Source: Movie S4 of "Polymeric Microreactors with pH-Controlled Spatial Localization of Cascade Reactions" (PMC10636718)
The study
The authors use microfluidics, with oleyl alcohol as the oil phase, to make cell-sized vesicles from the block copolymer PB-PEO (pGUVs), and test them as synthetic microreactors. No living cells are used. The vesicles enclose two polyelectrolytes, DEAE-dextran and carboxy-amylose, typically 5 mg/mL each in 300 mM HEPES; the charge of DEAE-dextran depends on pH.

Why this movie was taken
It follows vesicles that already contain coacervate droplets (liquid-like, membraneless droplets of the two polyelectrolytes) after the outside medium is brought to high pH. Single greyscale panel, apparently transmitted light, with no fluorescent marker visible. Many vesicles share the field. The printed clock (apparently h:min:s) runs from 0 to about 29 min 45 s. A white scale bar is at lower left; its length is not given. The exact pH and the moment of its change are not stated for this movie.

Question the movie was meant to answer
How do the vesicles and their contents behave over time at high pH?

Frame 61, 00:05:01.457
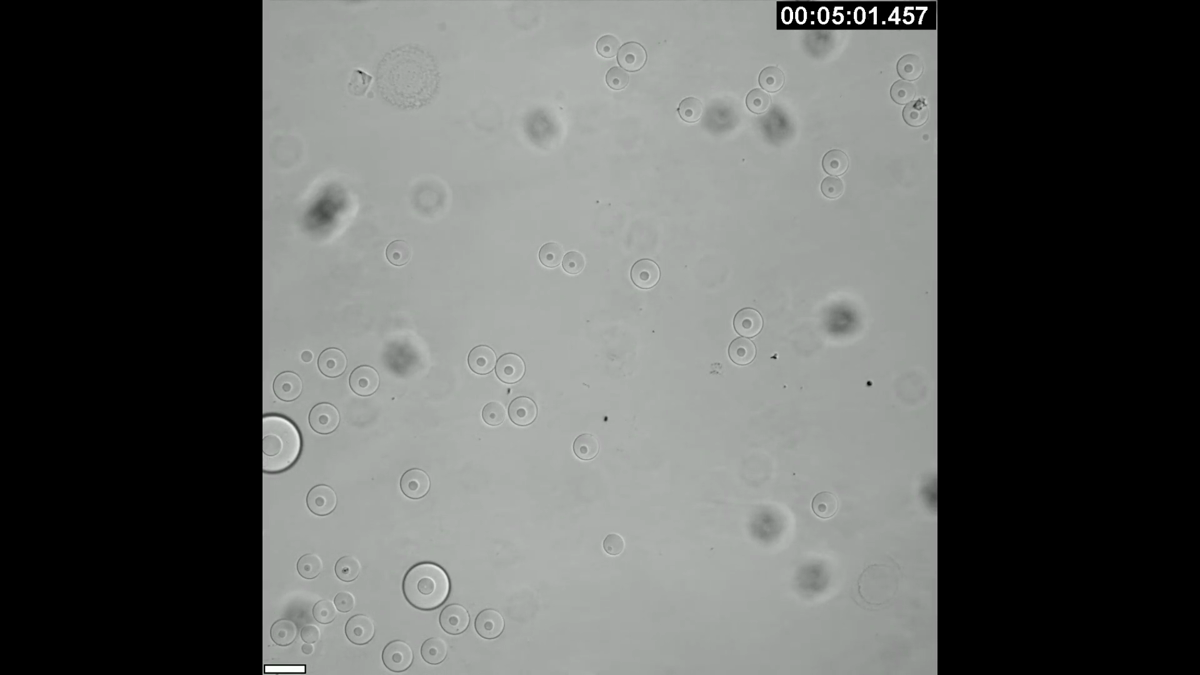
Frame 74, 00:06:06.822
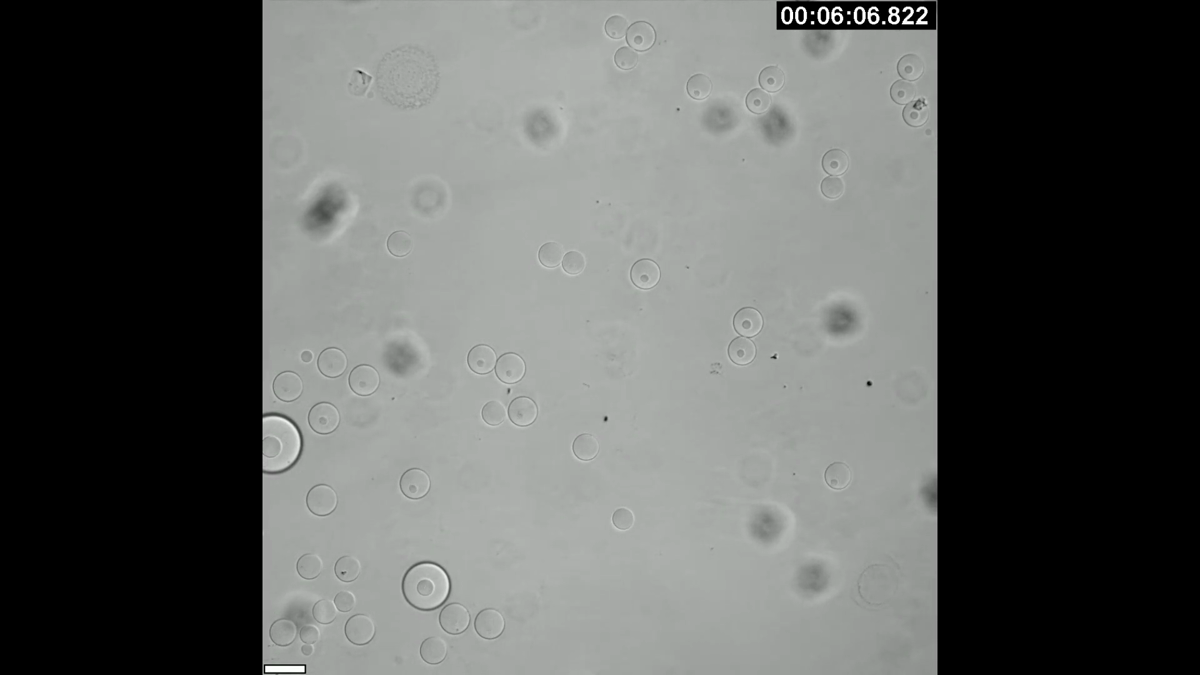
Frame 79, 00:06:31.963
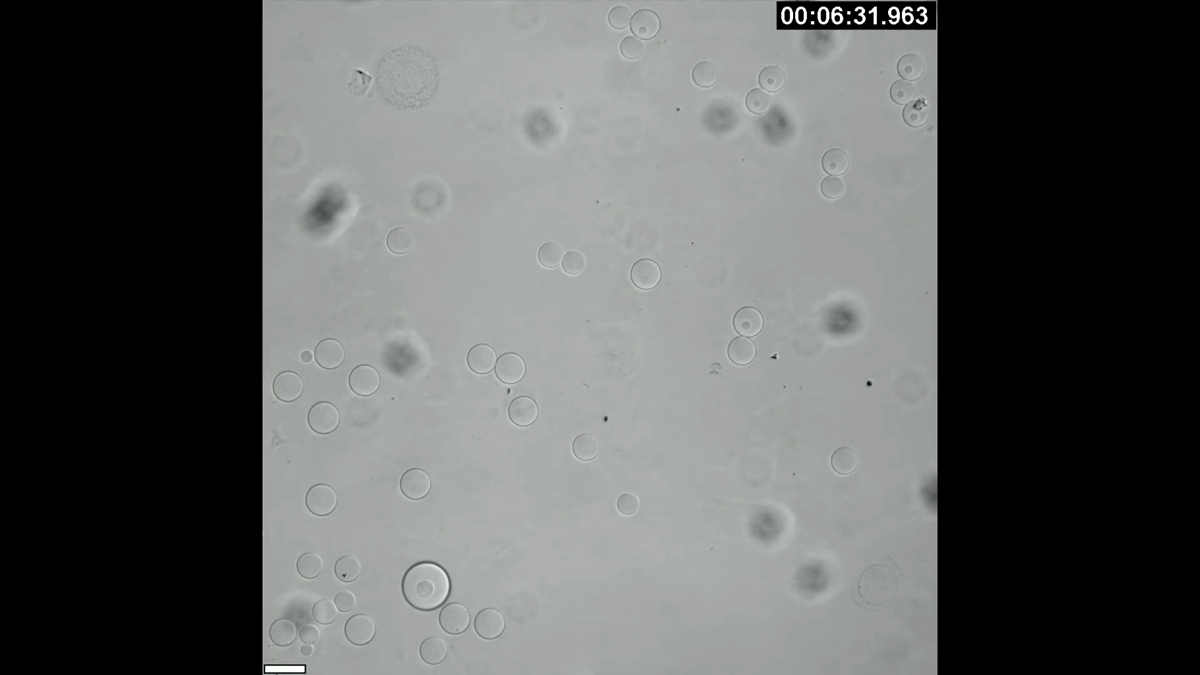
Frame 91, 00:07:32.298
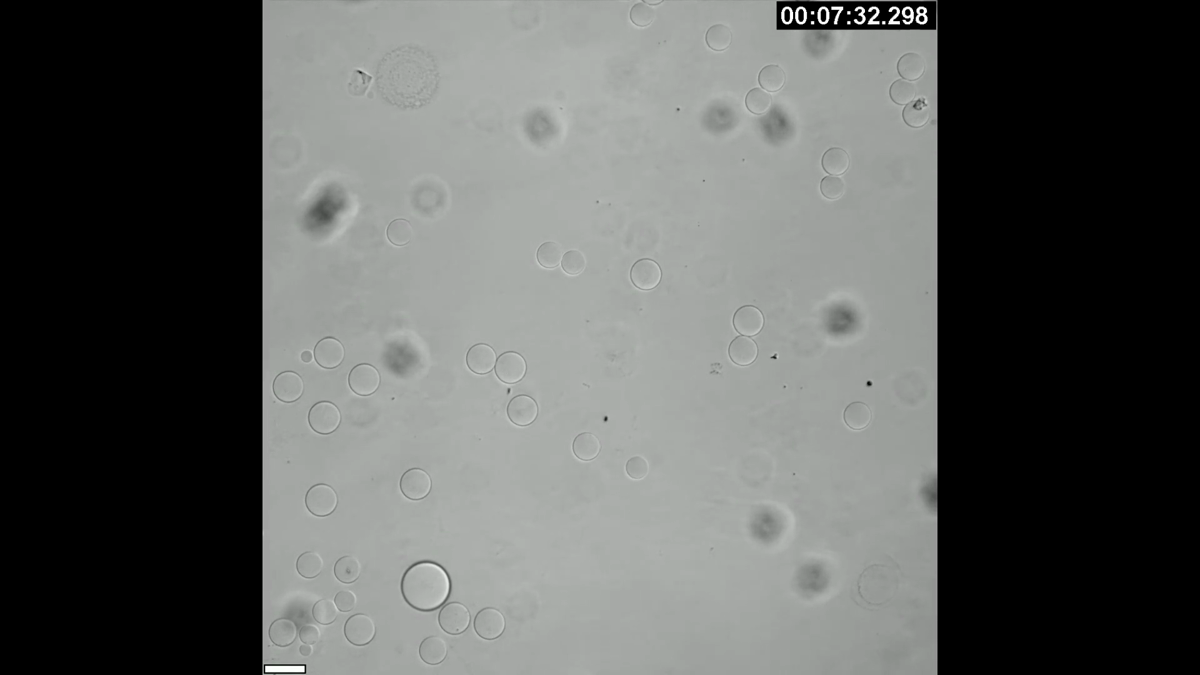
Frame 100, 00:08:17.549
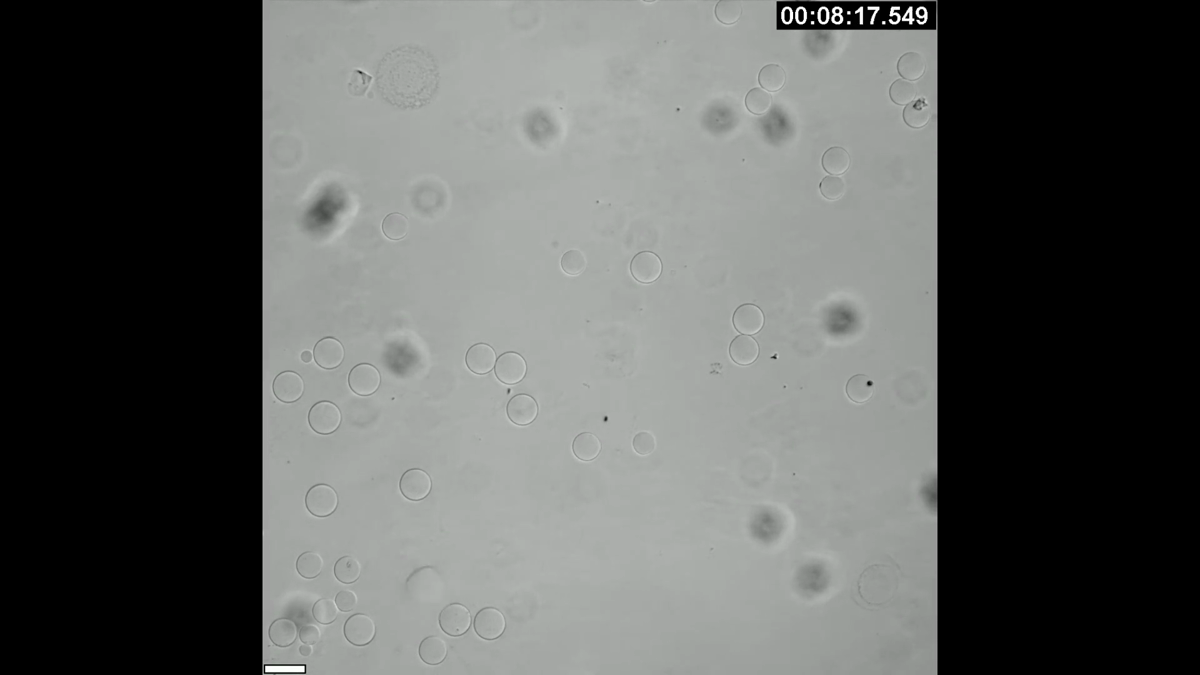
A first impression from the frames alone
Vesicles start swelling before their coacervates dissolve, and keep swelling long after. By the notes' measurements, widening starts after about 3:00, near-synchronously across the field, while dissolution is staggered and mostly falls between 5:45 and 7:30. Width then levels off near +12% by about 12:00, roughly 40% more volume. Release of chains from the droplet therefore cannot be the main driver. One inference is that titrating the 300 mM HEPES inside (proton out, cation in) loads far more osmolyte than the dilute polyelectrolytes could. HEPES also titrates before most DEAE amines, so water entry would precede dissolution. This would make the buffer a pH-driven volume actuator, separate from the coacervate switch. The simpler alternative is that the alkaline medium is hypo-osmotic; the synchronous onset favours it.

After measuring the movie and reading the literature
Vesicle volume change starts before droplets change
In alkali these artificial cells begin to swell slightly before their inner droplets dissolve and gain most of the extra volume afterwards, and in acid the ten that could be followed had lost at least half of the volume they would lose before droplets were visible, so droplet formation or loss is probably not the main driver of size, although what does drive it was not tested.

The cause of the swelling could not be tested here: no polymer-free vesicles, matched osmolarity or internal pH are available, and the alkaline result comes from one movie.

These polymer vesicles hold one droplet each, made of two charged polysaccharides, which dissolves in alkali. The first reader proposed that the vesicles swell before the droplet dissolves and long after.

The second half is firm. Radius levels off at +12% (about 40% more volume) by 12 min, while droplet contrast is nearly gone by 6.4 min. In 18 of 18 vesicles only 18-24% of the volume gain has occurred at half dissolution. The first half is weaker. Swelling bends upward before contrast falls in 14 of 18 and not in 4, and the lead is short. Distances between vesicles in contact rise early in 2 of 2 pairs, which argues against an edge artefact. Whether onset is synchronous is undecided: it shows no order with position but depends on vesicle size, and later swelling follows the spatial order of dissolution.

Movie S3 shows the same field, with at least three of the same vesicles, in acid. Shrinkage is already under way in the first frame, and in 10 of 10 bodies 50-72% of the later volume loss precedes clear droplet texture. Against this, raw texture had crept up 10-17% by 4 min, so invisible complexes may form earlier. Movie S5 does not separate the two events.

The paper plots these sizes in Figure 3c, including the swelling, and credits the shrinkage to an osmolality change caused by coacervation. The order is not stated in the text I read. The timing, with a rough count of polymers and counterions, makes coacervation unlikely as the main driver, but does not exclude it. The plot is also faster and larger than the movie as I measure it. Figures 4 and 5 were not opened.

An unmatched outside medium is the simplest cause. Buffer titration with cation exchange has the right sign and capacity, but its simple form fails: at the bulk dissolution limit of about pH 8.5 HEPES should be about 90% titrated, yet only a quarter of the swelling has occurred, and in acid the mismatch is reversed. Slow transport or internal salt could rescue it.

Nearest other work matches osmolarity at the pH step (PMC7187140) or uses osmotic shrinkage to trigger droplets (PMC11374812); proton-buffer osmotics is known in organelles (PMC9203271). What is left as new is the measured order and the doubt it casts on an attribution.

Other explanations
1. Outside osmolarity step (0.42). For: S3 shrinkage shows no lag and relaxes roughly exponentially; onset knee in S4 has no order with position; Methods mention no osmolarity matching at pH steps. Against: adding HCl or NaOH alone raises osmolarity both times, so swelling needs dilution or a weaker medium, which is undocumented.
2. Buffer titration with cation exchange (0.30). For: right sign both ways, enough capacity, later swelling shares the order of dissolution. Against: bulk coacervates vanish above about pH 8.5 (Figure S17 caption), where HEPES (pKa about 7.5) is about 90% titrated, so most swelling should precede dissolution; about a quarter does. In acid about 9% should precede droplets; 50-72% does. Water or ion lag, or high internal salt delaying coacervation (Figure S18 caption), could rescue it; untested.
3. Coacervation itself, as the paper says (0.13 as main driver). For: invisible complexes could act early. Against: timing in 18 of 18 (alkali, volume after) and 10 of 10 (acid), and size of effect.
4. Leakage or evaporation (0.12). For: membrane leaks small solutes. Against: plateau and reversal.
5. Focus or edge artefact (0.03 for the total; about 0.1 for the first 0.3%). Against: 2 of 2 contact distances, static debris.

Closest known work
Nearest: PMC10636718 (source, opened): same experiment; plots the size change and credits it to coacervation. What is left as new: the measured order in both directions, the three quarters of swelling after dissolution with its plateau, and hence the doubt about the attribution.
PMC11374812 (passages opened): double emulsions; hypertonic shrinkage triggers coacervates and isotonic return dissolves them; diameter also changed after acidic feed. Same: volume change upstream of phase change. Differs: osmolarity imposed.
PMC7187140 (passages opened): pH-reversible coacervates in lipid vesicles with iso-osmolar buffers; passages found report no volume change at the step.
PMC9440086 (passages opened): coacervates in semipermeable polymersomes; swelling by K+ and Mg2+ entry used to measure permeability; no pH-driven volume switch found.
PMC9203271 (passages opened): macropinosomes shrink by Na+ and Cl- loss; counter-transported H+ is osmotically inactive as it binds buffers. Same principle as the buffer idea.
PMC8264760 (passages opened): cell-volume model with proton exchange and impermeant buffer.
PMC13173656 (abstract only): oleyl alcohol raises PB-PEO permeability.
PMC6406578 (abstract only): buffers and vesicle pH; no volume claim seen.

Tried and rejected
Knee fits alone as a test of order: noisy (size 2.15-4.65 min, contrast 2.75-5.0 min) and 4 of 18 go against. Large thick-rimmed body in S4 as a non-swelling control: it grows about 4% by 7 min and is lost by about 8:17. Small bodies without an inner droplet as polymer-free controls: the one at (305,355) grew about 11% in area by about 6 min and later faded, the other did not clearly grow until later (74 to 84 px area); identity unknown, so not used either way. Movie S5: not discriminating. Tracks that jumped to neighbours dropped (vesicle 29, late part of vesicle 5); 8 of 18 S3 seeds not used in the onset fit. Water-permeability estimate: not used, no value found for this membrane and bar length unstated. My first draft called onset synchrony unsupported; the onset measures do not show positional order, so it is now undecided.

